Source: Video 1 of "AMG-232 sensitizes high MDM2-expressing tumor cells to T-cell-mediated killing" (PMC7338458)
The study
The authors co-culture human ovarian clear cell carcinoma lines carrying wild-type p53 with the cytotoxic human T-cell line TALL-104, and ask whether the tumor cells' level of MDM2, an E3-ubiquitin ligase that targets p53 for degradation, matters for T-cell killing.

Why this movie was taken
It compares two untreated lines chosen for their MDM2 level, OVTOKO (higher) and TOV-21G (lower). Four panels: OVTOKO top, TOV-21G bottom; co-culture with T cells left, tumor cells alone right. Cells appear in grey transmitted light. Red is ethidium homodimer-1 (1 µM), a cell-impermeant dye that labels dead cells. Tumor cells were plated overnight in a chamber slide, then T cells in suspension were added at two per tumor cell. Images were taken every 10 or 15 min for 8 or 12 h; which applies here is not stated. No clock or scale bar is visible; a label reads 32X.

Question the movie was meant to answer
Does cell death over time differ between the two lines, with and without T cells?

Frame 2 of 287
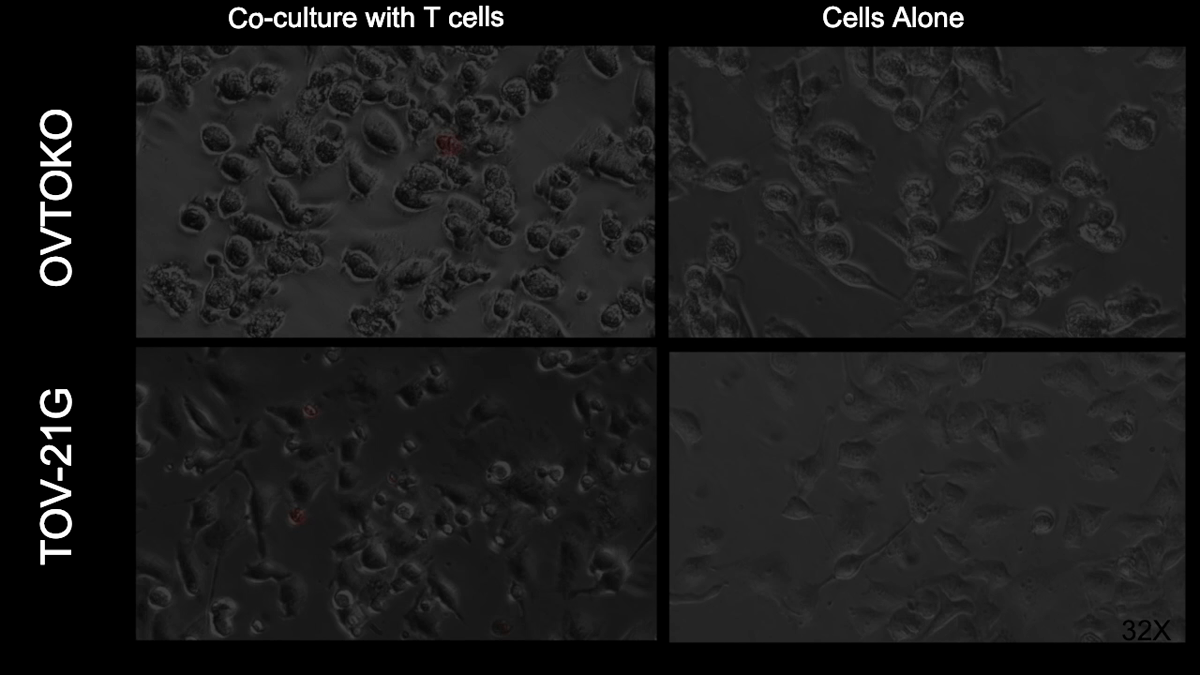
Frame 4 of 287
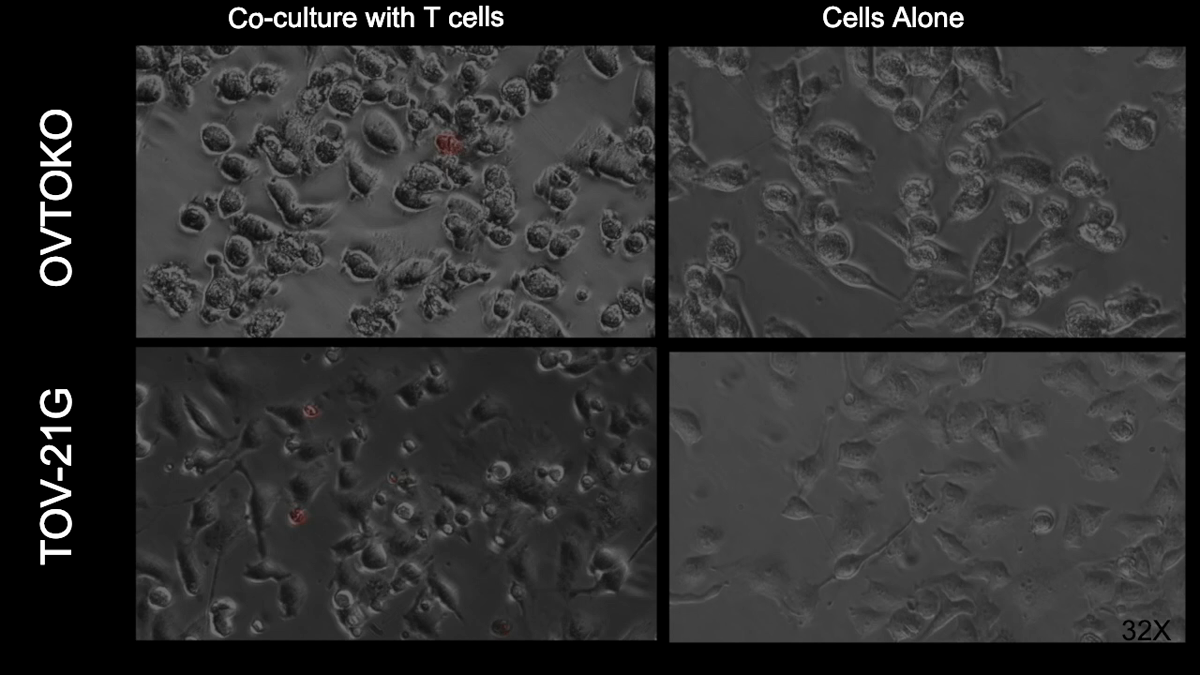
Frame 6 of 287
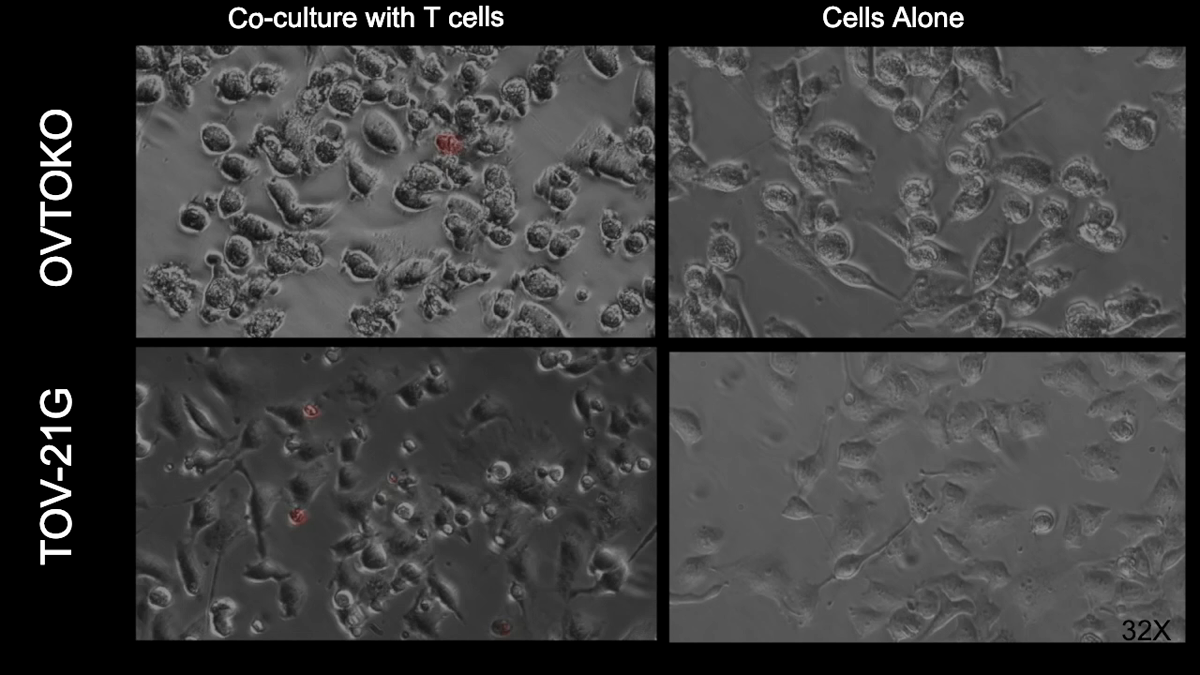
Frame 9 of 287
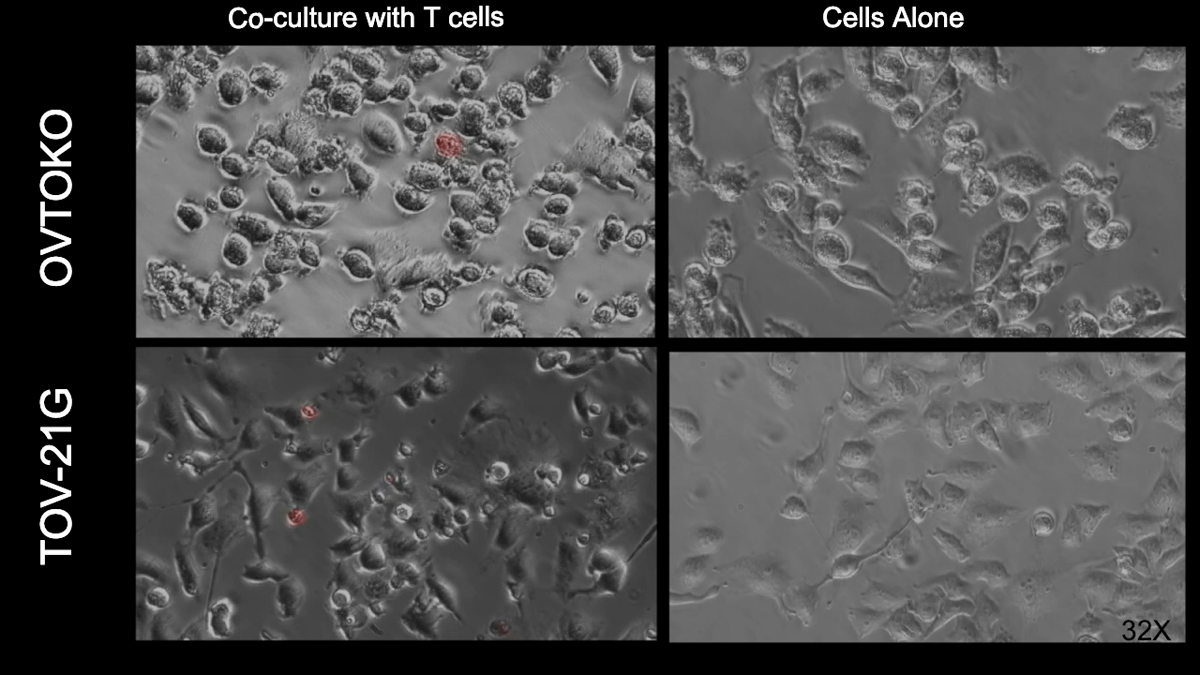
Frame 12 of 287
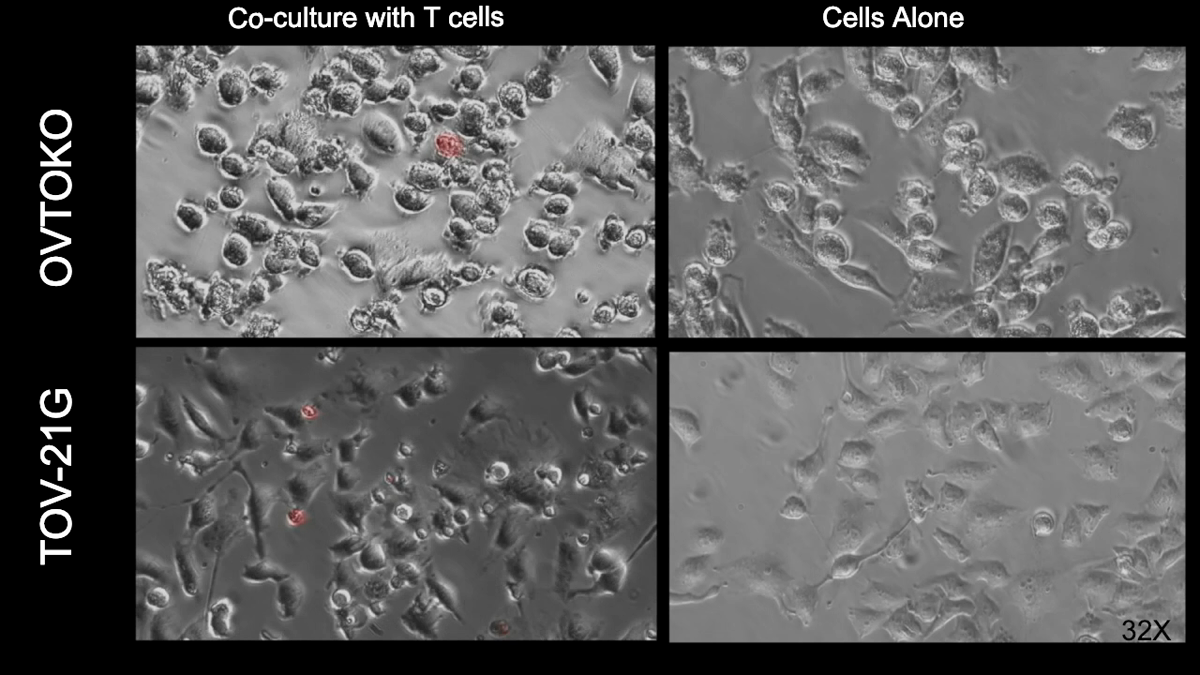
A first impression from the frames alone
T cells are hard to find at the stated two-to-one ratio, and visible numbers seem to differ between panels. At two T cells per tumor cell, small round cells should outnumber tumor cells. Among TOV-21G only scattered small round or crawling bodies are obvious; with OVTOKO hardly any can be picked out. The OVTOKO co-culture is also more crowded and made of more compact bodies than OVTOKO alone from the first frame. Inference: T cells may be floating above focus, unevenly settled, or hidden inside what the notes called tumor-cell clumps. The actual local ratio could therefore differ between lines and produce the death difference without any MDM2 effect.

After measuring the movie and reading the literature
Few visible T cells in "resistant" panel
In one movie panel used to show that a cancer line resists T-cell killing, hardly any T cells can be picked out, although they are easy to see in the sensitive line's panel, so this one pair of panels cannot show whether each T cell kills less well.

The decisive test, counting labelled T cells and contacts, cannot be run on this movie, and my automated substitutes did not support a difference between the two co-cultures. What follows rests on unblinded counts by eye.

The movie is meant to show that OVTOKO, with more MDM2, survives T cells that kill TOV-21G. That needs both lines to meet similar numbers of T cells. A stationary speck in the same place in all four panels shows that field and magnification match. There are about 47 distinct images.

Small bright bodies, 12-16 px wide and like the labelled T cells of the companion movies, are plain among TOV-21G: 20-25 beside 45-50 tumor cells at frame 28, below the stated two to one. In the OVTOKO panel I find 4-8 uncertain candidates at each of three of three times. Against this, the measured fraction of small bodies is alike, 0.07 and 0.08, in a segmentation that could not split clusters, and a template detector failed its controls. Extra crowding of OVTOKO with T cells is weak, 0.63 against 0.61 coverage.

The near-absence is found in 1 of 4 OVTOKO co-culture panels. The two OVTOKO panels of File #4 and the single cell of File #3 carry obvious T cells. So it belongs to this panel and not to the line. OVTOKO here is rounded and blebbing with and without T cells, unlike the spread or spindle OVTOKO of File #4 and Fig. 1, and that can hide T cells. OVTOKO with T cells also changes more from image to image than alone, and its red objects rise from 1 to 6 against 0 to 0 alone, which suggests that some T cells are present and active, though red objects were not assigned to a cell type.

Whether T cells are scarce, hidden or out of plane is therefore undecided. That unequal exposure makes the paper's death difference is unlikely as a whole account: one of one OVTOKO cell in File #3 survives several T cells, File #4 control OVTOKO has visible T cells and by eye little death, and knockdown is compared within each line with labelled cells, random fields and three replicates. Still, Figs 1 and 2 plot no T-cell or contact numbers for any killing experiment.

That encounter number shapes killing readouts is known. What remains is a caution about one illustrative panel.

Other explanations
1. T cells present at similar numbers but hidden in or on clumps (0.3). For: image-to-image change 0.6-0.75 against 0.44-0.59 for OVTOKO alone; some 18-22 px bodies; red rises 1 to 6. Against: OVTOKO alone has the same blebs and clumps, and panel contrast differs, which can affect the change measure.
2. Culture state, line or panel assignment differs (0.1). For: both OVTOKO panels here are largely rounded and blebbing, while OVTOKO is spread or spindle in File #4 and Fig. 1b, c. Against: the alone panel has some spindle cells; density and days in culture could explain it. Nothing shown proves a mix-up.
3. Display or focus only (0.1). For: contrast differs widely between panels. Against: same scale, tumor-cell edges in focus, and non-recognition at 3 of 3 times.
4. T cells still floating or unevenly settled: one route to true scarcity (0.45 in all). Against floating alone: it persists to frame 262, long after cells should sediment (established knowledge).
The remaining 0.05 is for other causes. No test here separates 1 from 4.

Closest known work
Nearest opened: PMC4288473 (meeting abstract), nanowell time-lapse in which T-cell behaviour, killing kinetics and T-cell fate vary with the number of tumor-cell encounters. Same: encounter number shapes killing readouts. Differs: CAR-T cells, encounters counted, no MDM2. PMC13068002 (CellTrap; not opened, abstract opening only): stochastic local effector-to-target ratios by design. PMC2228076 (opened by keyword): origin of OVTOKO and OVMANA; does not settle culture shape. PMC7338458 is the source. What is left as new is only the remark that one panel of this movie does not show its T cells; no general biology. The searches returned nothing on this panel.

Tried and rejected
Ring-template detector: failed its positive control and fired in panels without T cells. Watershed size distribution: showed no co-culture difference (fraction under 18 px 0.07 against 0.08) but did not split clusters; reported as not supporting the finding. Coverage: threshold dependent. Scale mismatch between panels: tested with the fixed speck and rejected. Not done: tracking of T cells, contact counts, blinded counts, red counts in File #4. Scripts that failed; rerun.

